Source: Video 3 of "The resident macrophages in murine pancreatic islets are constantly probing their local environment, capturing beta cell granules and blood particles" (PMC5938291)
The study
The authors image islets freshly isolated from non-diabetic mice by two-photon microscopy, and examine how resident macrophages relate to beta cells and blood vessels.

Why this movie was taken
To look at macrophages and material from the circulation. Cx3cr1+/GFP mice were injected intravenously with 50 nm fluorescent microparticles and DyLight 594 tomato lectin; islets were harvested 10 min later and filmed live in a heated chamber, so there is no blood flow. Blue: GFP, macrophages (the caption calls them CD11c+). Red: tomato lectin, blood vessels. Green/white: microparticles. Magenta is presumably blue and red overlapping in the view. Left: 3D view in a bounding box, scale bar 50 µm. Two enlarged views appear at right later in the movie, without their own scale bars. Stacks in this study had 15–25 optical sections, 2.5 µm apart; the frame interval for this movie is not given. The printed clock (h:min) runs from 0:00 to 1:20.

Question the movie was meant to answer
How do islet macrophages behave over time in relation to the blood vessels and the injected microparticles?

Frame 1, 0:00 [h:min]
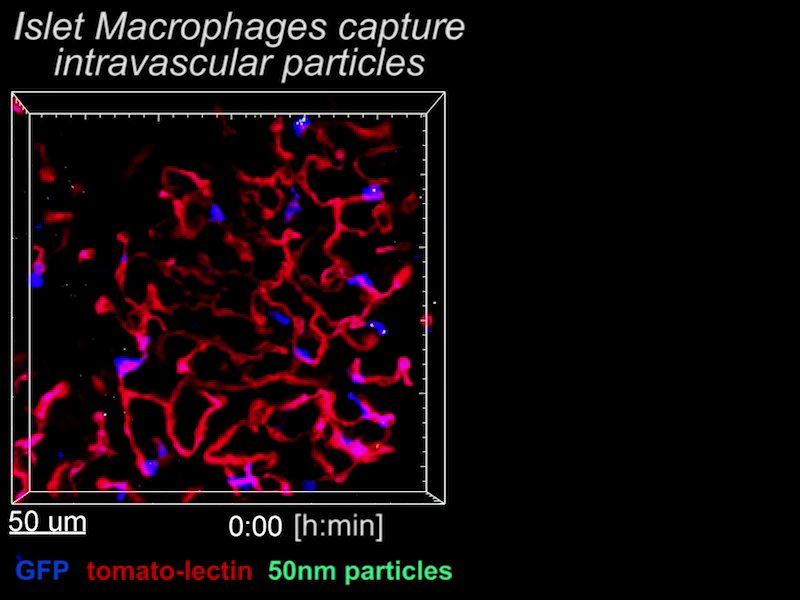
The islet is a cluster of endocrine cells, unlabelled here and filling the dark spaces, threaded by a dense capillary bed that carries glucose in and hormones out. Lectin given in the blood has bound the sugar coat of the endothelium, so the winding, looping capillaries show which vessels were perfused. In other work, islet endothelium is thin and fenestrated, and resident macrophages sit against it, sampling both blood and beta-cell products.

Cx3cr1-GFP marks roughly twenty macrophages or parts of them, scattered singly and mostly beside or overlapping capillaries. Overlap in this 3D view suggests close contact but cannot place a cell inside or outside the vessel wall; some of it could also be lectin bound or taken up by macrophages.

Several macrophages, especially toward one side of the islet, already carry bright particle spots, while few spots lie elsewhere. They probably acquired them during the 10 minutes of circulation or during isolation, before filming. Single 50 nm beads are below optical resolution, so bright spots may be clusters, perhaps in endosomes.

With flow stopped, no new particles can arrive by blood. The movie can therefore test whether macrophages hold their perivascular posts, extend processes along vessels, and keep or gather the particles already there.

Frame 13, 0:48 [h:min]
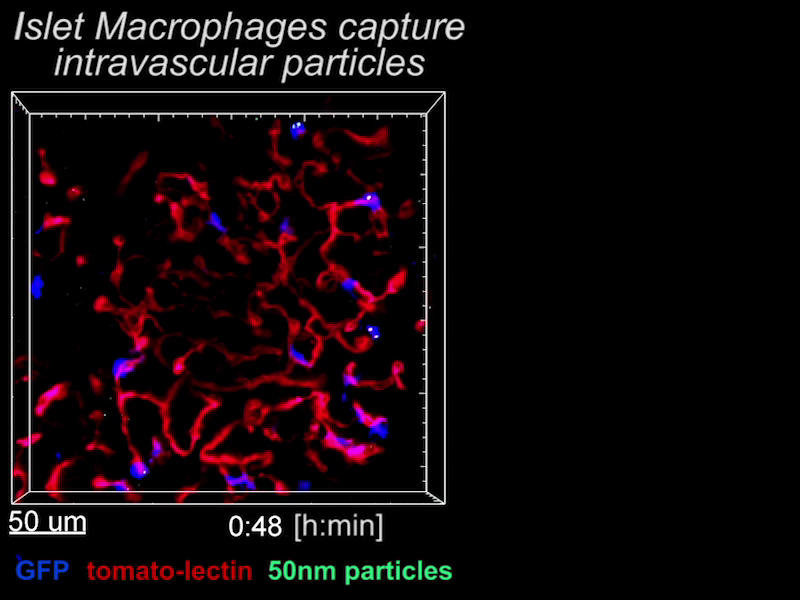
Most macrophages hold their perivascular posts for 48 minutes while reshaping locally, as expected of resident cells that survey from a fixed base. One first closes a gap: the cell body beside the vessel loop in the upper islet shrinks and moves some 10–15 µm onto the nearby capillary by 0:24, then stays there. A central macrophage fades by 0:24, perhaps by moving or drifting out of the imaged depth. One small GFP-positive cell seems to creep along a capillary toward its end, brightens beyond it at 0:32, then is lost; it may be a more motile cell, possibly a monocyte.

Particle-bearing macrophages keep their cargo, but its brightness is not steady. One edge cell's spot dims to about half by 0:32 and is brighter than at the start by 0:48, while a cell with two spots brightens more gently. Beads clustering in endosomes could brighten a spot, but a dip and recovery fits movement through focus better. The macrophage at the lower vessel bend, with only a faint, soon lost speck at first, shows a bright spot from 0:32 onward. It may have collected beads lingering on nearby endothelium or concentrated beads already inside, though a focus shift could also reveal them. No macrophage is seen taking a bead from a vessel lumen.

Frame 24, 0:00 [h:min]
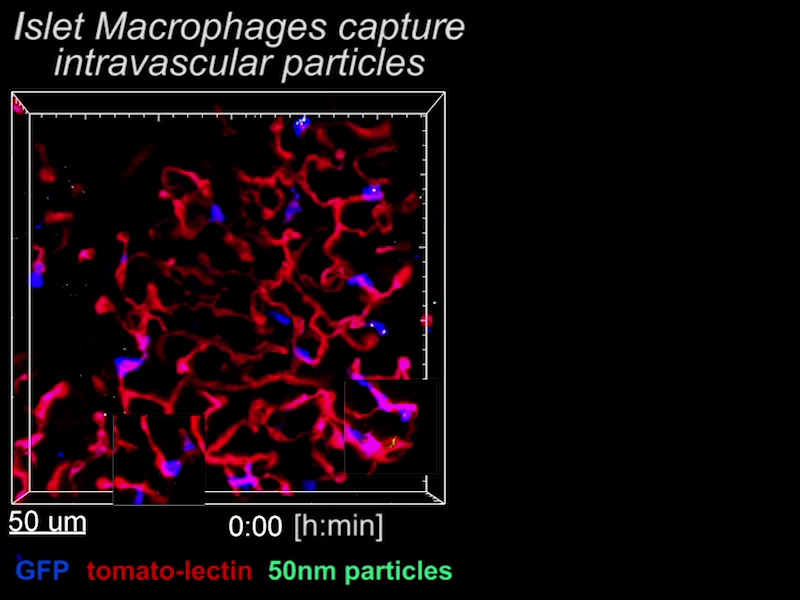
Through 1:20 the macrophages stay at their vessels, but their edges remain active. The cell at the lower-right islet edge pushes out short, spiky processes, the one beside the upper-left capillary loop stretches sideways by 1:20, and the lower-bend cell spreads. This probably reflects actin-driven probing from a fixed base. Cells already holding bright particle spots still show them at 1:20, which fits endosomal storage, since polymer beads are not readily digested. One edge cell's spot falls to about a fifth of its 0:48 brightness, though, so storage is not uniform or the spot is leaving focus.

The clock then returns to 0:00, so the reappearance of the central macrophage is a replay, not a return. Capillaries around its place also dim later in the run, so depth drift or fading now seems likelier than migration for its loss.

The replay outlines two sites, the lower-bend macrophage and the lower-right cluster. In the second, particle signal overlaps a lectin-labelled vessel beside macrophages: possibly beads left in the lumen or on endothelium, within reach of a macrophage process. No uptake is visible yet.

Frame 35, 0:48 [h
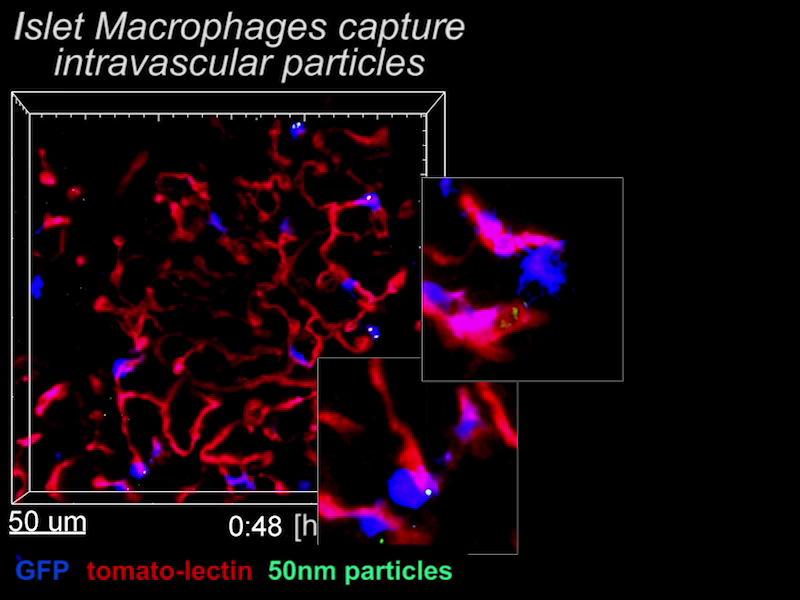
The enlarged replay shows a macrophage reaching from its capillary toward particle-loaded endothelium nearby. At the islet edge, the cell at the vessel tip starts as a compact body. From about 0:24 it spreads off the vessel, and by 0:40–0:48 it bears many short processes, its free body covering roughly four times its early area after allowing for magnification. Actin-driven protrusion probably powers this. Some processes point toward the neighbouring lectin-labelled vessel, and faint GFP lies close to its particle patch at 0:48, with one pale speck at its tip. The patch still overlaps lectin rather than GFP and looks dimmer, so contact is possible but transfer is not shown.

The lower-bend macrophage shows at most faint, fading specks through 0:24. At 0:32 a bright spot appears where GFP overlaps lectin, and it stays with the cell as the body broadens and rounds. This could be collection at the vessel-facing side, but a bead spot outside any macrophage appears just as abruptly at almost the same time, so a shift into focus is at least as likely. The point this cell had raised toward its neighbour thins and breaks into a separate GFP fragment.

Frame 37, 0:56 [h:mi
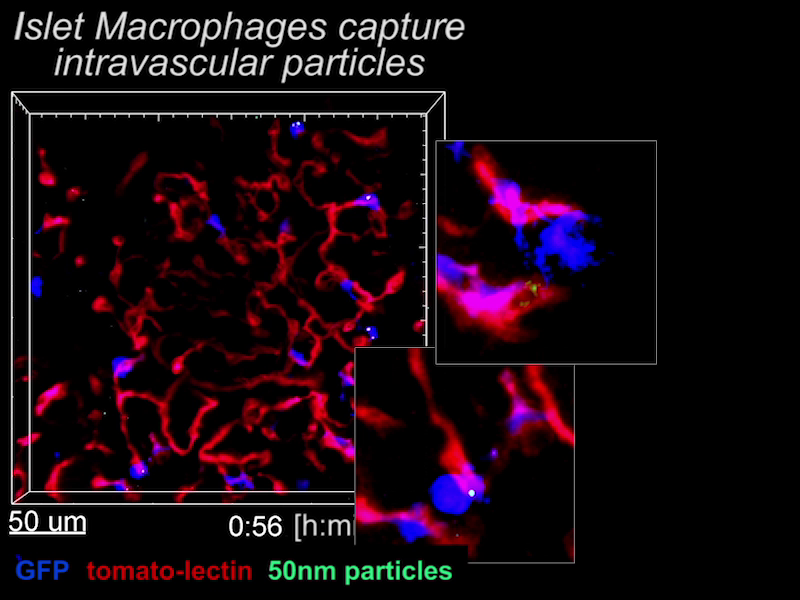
The islet-edge macrophage keeps extending toward the particle-loaded vessel, and its reach now looks directed as well as exploratory. Its body opens into a looser, lacy shape, and by 0:56 a thin, broken GFP trail runs from it to the margin of the particle patch, where only a faint speck lay at 0:48. A second strand drops from the GFP-positive area on its home capillary, from this cell or a neighbour. Branching actin probably drives such thin processes, which would let a macrophage sample nearby endothelium without giving up its post. Stress from isolation or light could also roughen its outline.

The particles stay on the lectin-labelled vessel. Their signal is clearest on the side facing the process, but none has clearly moved into the GFP-positive cell, so this is apparent contact, not shown capture.

The lower-bend macrophage stays rounded and holds its single spot beside the vessel, consistent with stable retention. The fragments between it and its neighbour have not joined, so a continuous process there remains unproven.

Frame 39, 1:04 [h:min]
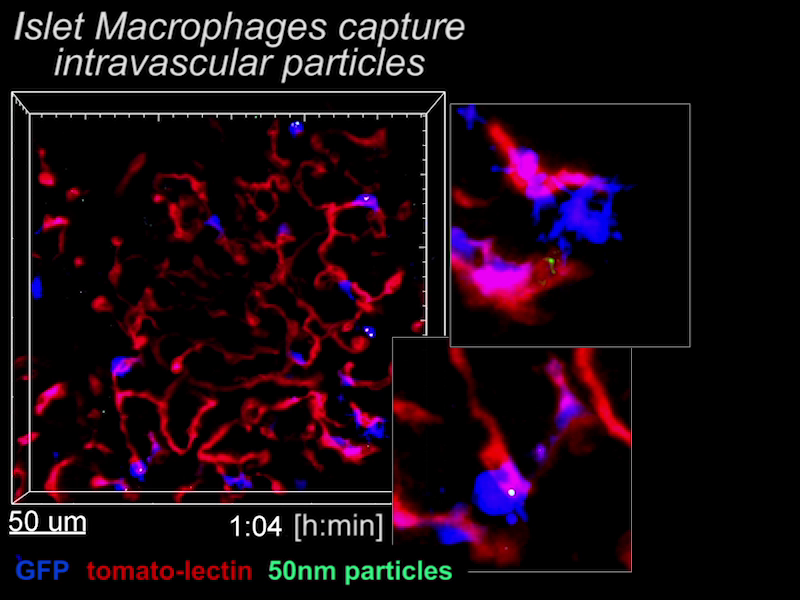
The islet-edge macrophage keeps its contact site at the particle-bearing vessel while remodelling the rest of its body. Its lacy outline resolves into fewer, thicker arms, and the strand toward the particles persists, ending at their margin. This probably reflects some protrusions being stabilised while others retract. The particle signal, two loose patches at 0:56, is now mainly one bright clump on the side facing that strand, though its total has not grown. The process may be gathering beads, but shifting or focus could also concentrate the signal. It still overlaps lectin, so internalisation is not shown.

The lower-bend macrophage keeps its single spot at the vessel-facing side and puts out small, rounded buds on its lower side. These could be exploratory protrusions or blebs from stress, so holding cargo does not stop it reshaping.

The GFP fragments between it and its neighbour now lie along a faint lectin-positive strand, so they may follow a thin capillary.

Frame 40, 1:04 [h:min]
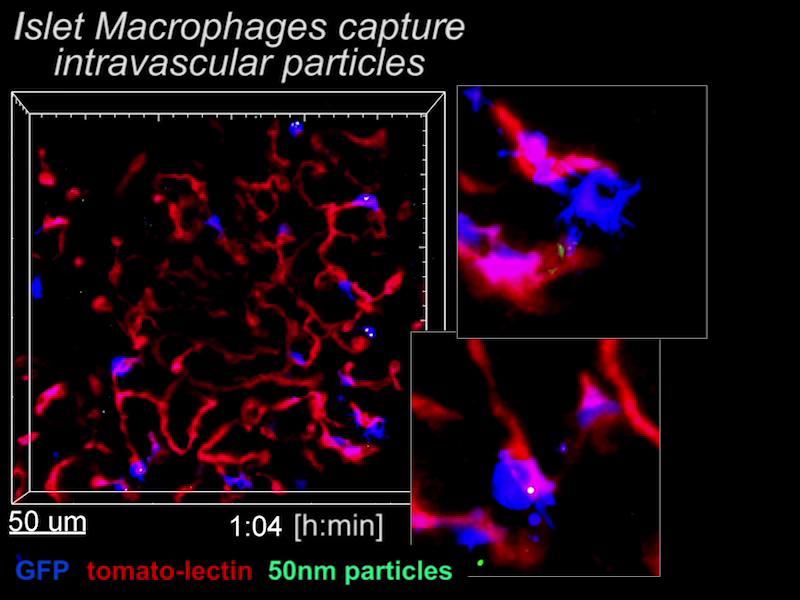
The islet-edge macrophage draws its loose body into a mass with a few pointed arms, covering about the same area, yet keeps its strand at the particle-bearing vessel. Retracting some protrusions while holding others would fit adhesion at selected contacts. The main particle clump now lies against the GFP strand as a short, elongated streak, and tiny specks appear on or beside the strand itself. After the brief pale speck at 0:48, this is a second hint of cargo passing onto the macrophage, though a process merely overlying the beads in this 3D view would look the same. Some particle signal stays on the lectin-positive vessel, so any collection is partial.

The lower-bend macrophage keeps its spot while its lower buds lengthen into a short process, with a rounded bud beyond, which favours active protrusion over simple blebbing for at least part of that edge. Its neighbour shortens, and the GFP fragments between them shrink to one dot, arguing against a stable bridge.

The enlargements advance twice for every 8-minute step of the printed clock, so these changes probably took about 4 minutes.

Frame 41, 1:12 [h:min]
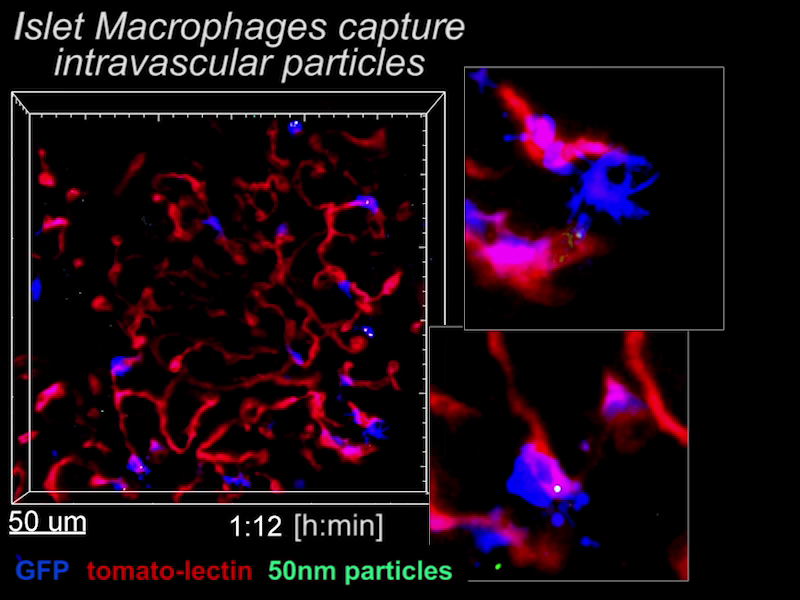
The islet-edge macrophage now gives the strongest evidence so far of taking particles from the vessel. A brighter, compact spot sits on the GFP strand where only tiny specks lay before, while the elongated clump beside it on the lectin-positive vessel has broken into dimmer fragments. The opposite changes fit beads moving onto the process, perhaps by adhesion, engulfment and clustering in an early endosome. Total particle signal at the site also drops by about a quarter, however, so beads shifting in depth beneath the strand remain possible, and nothing shows whether the tip has crossed the endothelium. Particles left on the vessel mean any collection is partial.

The cell's body reopens around a gap and sends long, curved arms away from the vessel, so it keeps exploring elsewhere while this contact holds.

The lower-bend macrophage becomes more angular but retains its spot. Its lower process looks beaded again, with a separate GFP fragment farther out, so my case for steady process growth weakens; thin links, shed fragments or blebbing remain possible.

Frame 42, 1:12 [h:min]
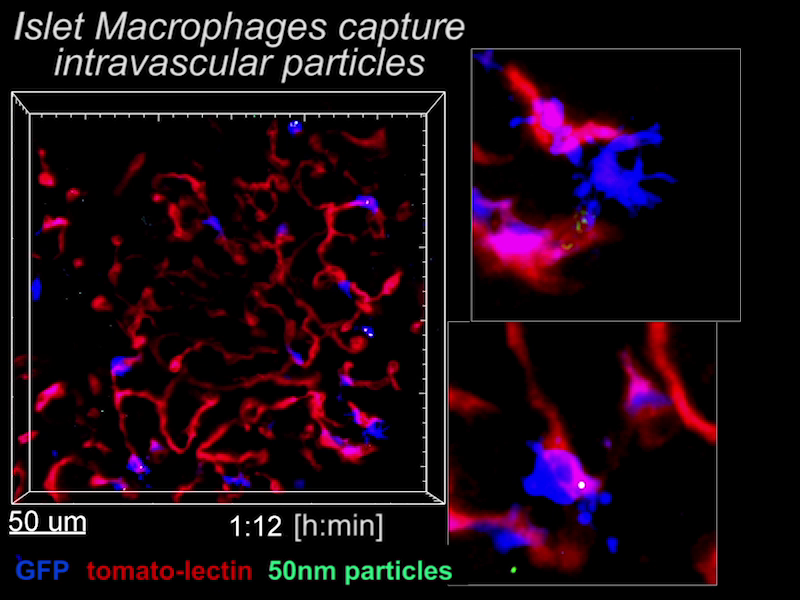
The islet-edge macrophage keeps working the same contact at the particle-bearing vessel while it rebuilds its far side. The ring in its body opens into separate arms, including a thick one and a thin bent one, all pointing away from that vessel, as fast actin turnover would produce. The strand toward the vessel becomes a chain of rounded lobes, so it may be thinning between them or partly retracting.

Particles now cluster around the strand's tip. One pale spot still overlaps GFP, with specks along its margin and slightly nearer the cell body, while a curved fragment stays behind on the lectin-labelled vessel. This fits beads being gathered at the tip, but the compact spot I called the strongest evidence of uptake has dimmed and broken up, so stable internalisation looks less certain.

The lower-bend macrophage retains its spot. Its beads of GFP look rounder and more separate, favouring blebs or fragments over a process. Its neighbour extends a thin point along its own vessel.

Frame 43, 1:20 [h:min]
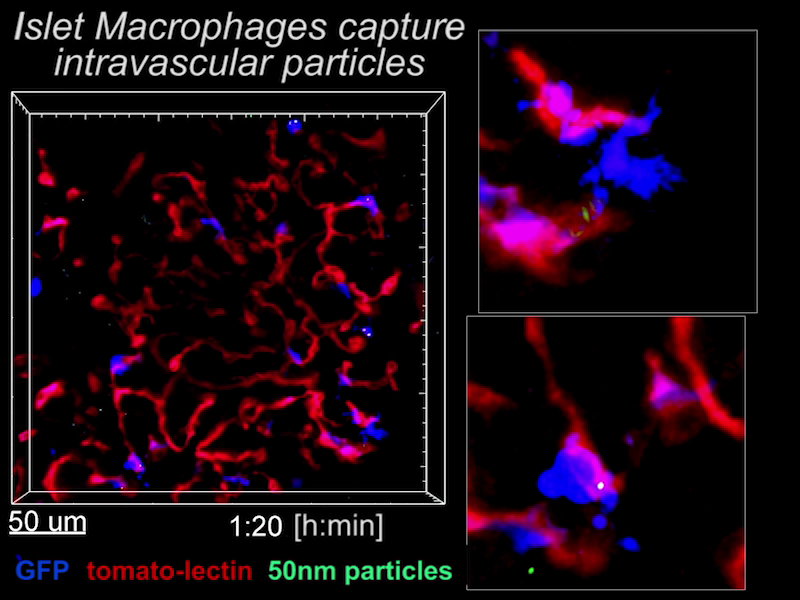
At the end of the run, the islet-edge macrophage still touches the particle-bearing vessel, but its cargo remains unsettled. Its separate arms merge into a broad, ragged body, with one arm reaching back toward its home capillary, probably as actin-driven sheets fill the gaps. The lobed strand becomes more continuous, its tip lying over the lectin-labelled vessel. Particles form a streak beside the tip, a fainter one along its edge and a curved remnant farther off. The pale spot that overlapped GFP is gone, so my earlier case for uptake weakens: beads may be held at the surface, or merely lie beneath the process.

The lower-bend macrophage rounds into smooth lobes yet keeps its spot, supporting stable retention, and a nub overlapping lectin now extends up its capillary. Its neighbour loses GFP from the thin point noted earlier, while its base meets the adjacent vessel and faint GFP appears on the far side, perhaps a process spanning it. These cells keep reshaping without leaving their vessels.

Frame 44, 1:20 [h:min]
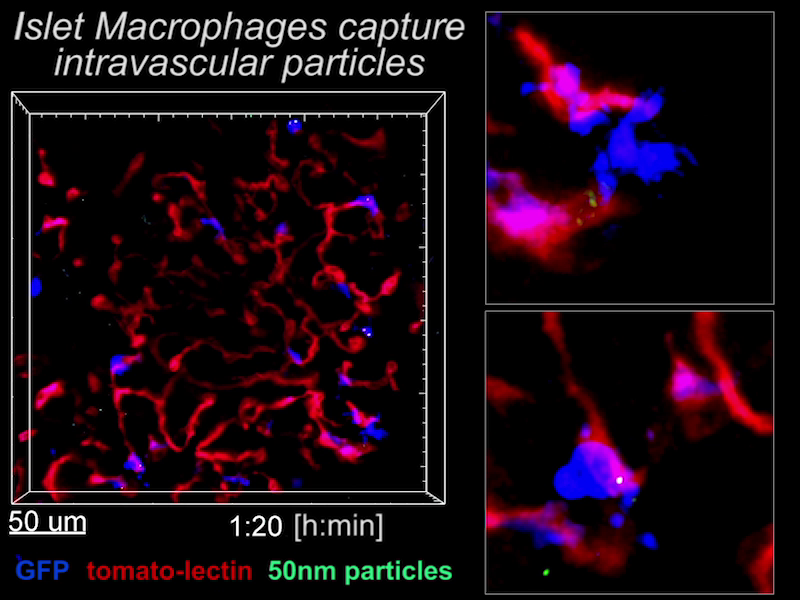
The islet-edge macrophage ends the run by consolidating its foothold at the particle-bearing vessel. The narrow, lobed strand becomes a broader, nearly continuous foot, while the opposite side of the body trades its ragged fringe for a smoother edge with a few spikes. The spike above the home capillary draws in to a blunt lobe. This fits actin being redistributed toward an adhesive contact, though a small change in focus could also thicken the strand.

The particles stay at the margin of that foot: a curved streak lies against it, smaller spots remain farther along the lectin-labelled vessel, and at most a faint speck overlies the GFP. Prolonged contact is therefore well supported, but uptake at this site is not.

The lower-bend macrophage smooths into two lobes and keeps its spot, so retention is the firmer finding. Its neighbour's far-side GFP remains weak, so a process spanning the vessel is unconfirmed. The enlargements advance twice per 8-minute clock step, so this last reshaping probably took about 4 minutes.

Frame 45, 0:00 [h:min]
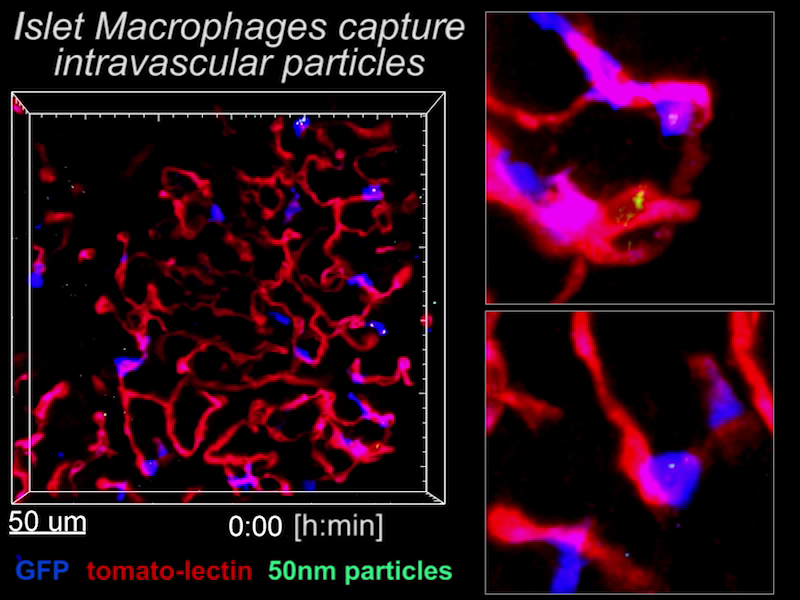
The clock has looped back to 0:00, so the macrophages have not reversed; the replay sets their starting state against their end state. The islet-edge macrophage starts with only a compact free body, joined to GFP that overlaps lectin along its home capillary, and has no process of its own at the particle-bearing vessel. Its final spread body and foot therefore represent real net growth, roughly fivefold in free projected area and well beyond the sideways drift of the tissue. A faint lectin-positive capillary bridges the two vessels at the start, close to where the body later spreads, and might have offered it a path.

The particle clump and its scattered specks already lie on the vessel at 0:00, so the beads arrived before the macrophage, and much of the clustering needed no help from it. GFP overlapping lectin on that vessel suggests that another macrophage already sits beside them. The islet-edge cell also starts with a pale particle spot of its own, not evident at 1:20.

The lower-bend macrophage already contains a small speck at 0:00, so its later bright spot need not be its first cargo.

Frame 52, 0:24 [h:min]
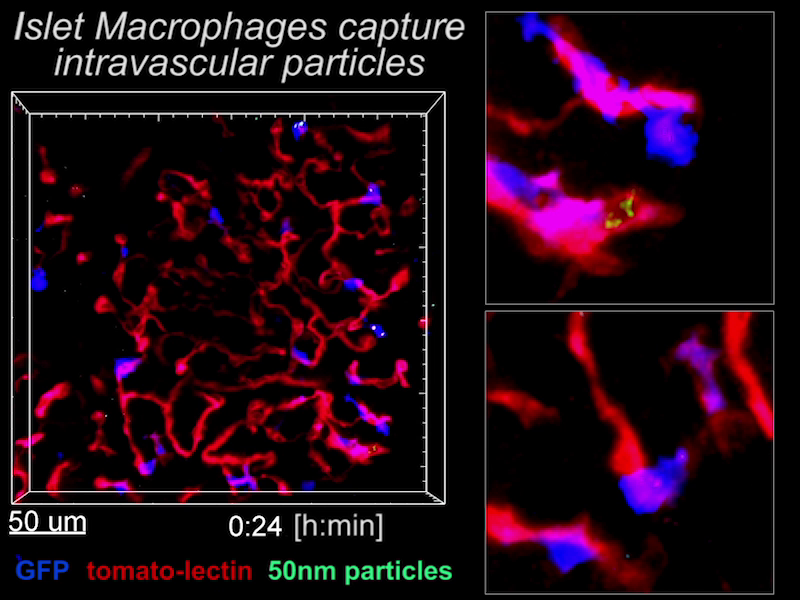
The macrophages reshape from anchored positions within 24 minutes, each in its own direction. The islet-edge cell, attached under its capillary tip, first lengthens away from it, then by 0:24 pushes out a blunt lobe and broadens into a ragged-edged body. Actin-driven protrusion probably powers this. Its pale internal spot fades to nothing as it spreads, which could mean dispersal or a shift in depth, so retention is not uniform.

The particle clump rearranges into a hooked streak and then two patches before this cell reaches it, so such regrouping needs no contact from it. The macrophage that probably sits on the particle-bearing vessel keeps a small point it already had at 0:00, and could be handling the beads itself.

The lower-bend macrophage grows a point toward its neighbour while the specks inside it dwindle almost to nothing. That neighbour extends a branched process along a faint lectin-positive strand, while a third macrophage retracts its stalk to a blunt, triangular body at its vessel, so extension and withdrawal run side by side.

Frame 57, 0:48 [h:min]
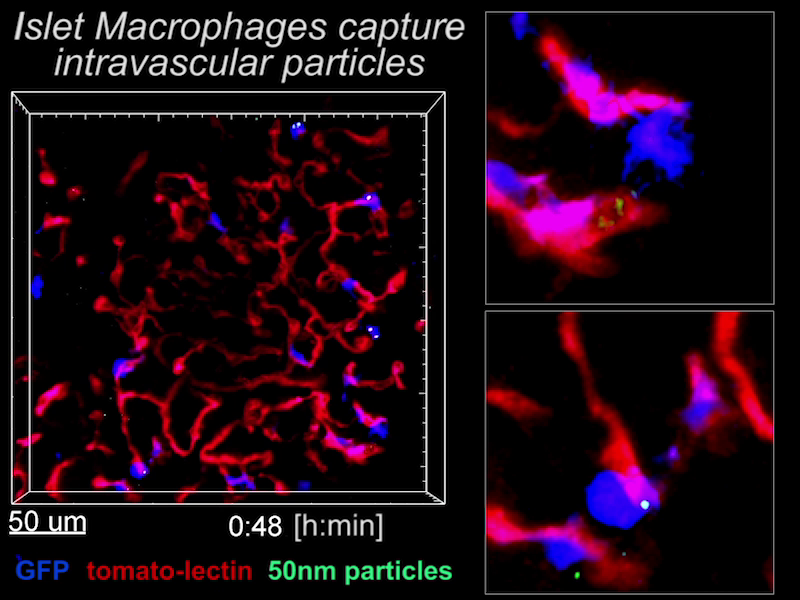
The lower-bend macrophage reshapes around a vessel-side cargo that stays within about 2 µm of the same place. A bright bead spot appears in one step, by 0:32, roughly 5 µm from where its faded starting speck lay. It brightens inside a still-rounded body, and then a smooth lobe swells out the opposite way, leaving the spot at the lectin-overlapping edge. This could be compaction of beads, new capture or a rise into focus. A separate bead spot outside any GFP or lectin appears one step later below another macrophage, just as suddenly, which favours focus. It also shows that not all beads lie in labelled vessels or macrophages.

The point this cell had sent toward its neighbour thins and separates into a GFP fragment by 0:40. Meanwhile the neighbour draws GFP from its far arm into a compact base.

The islet-edge macrophage turns spiky by 0:40 and reaches toward the particle-bearing vessel. A pale speck lies near its faint GFP tips at 0:48, but most particles remain on the vessel, so capture there is unproven.

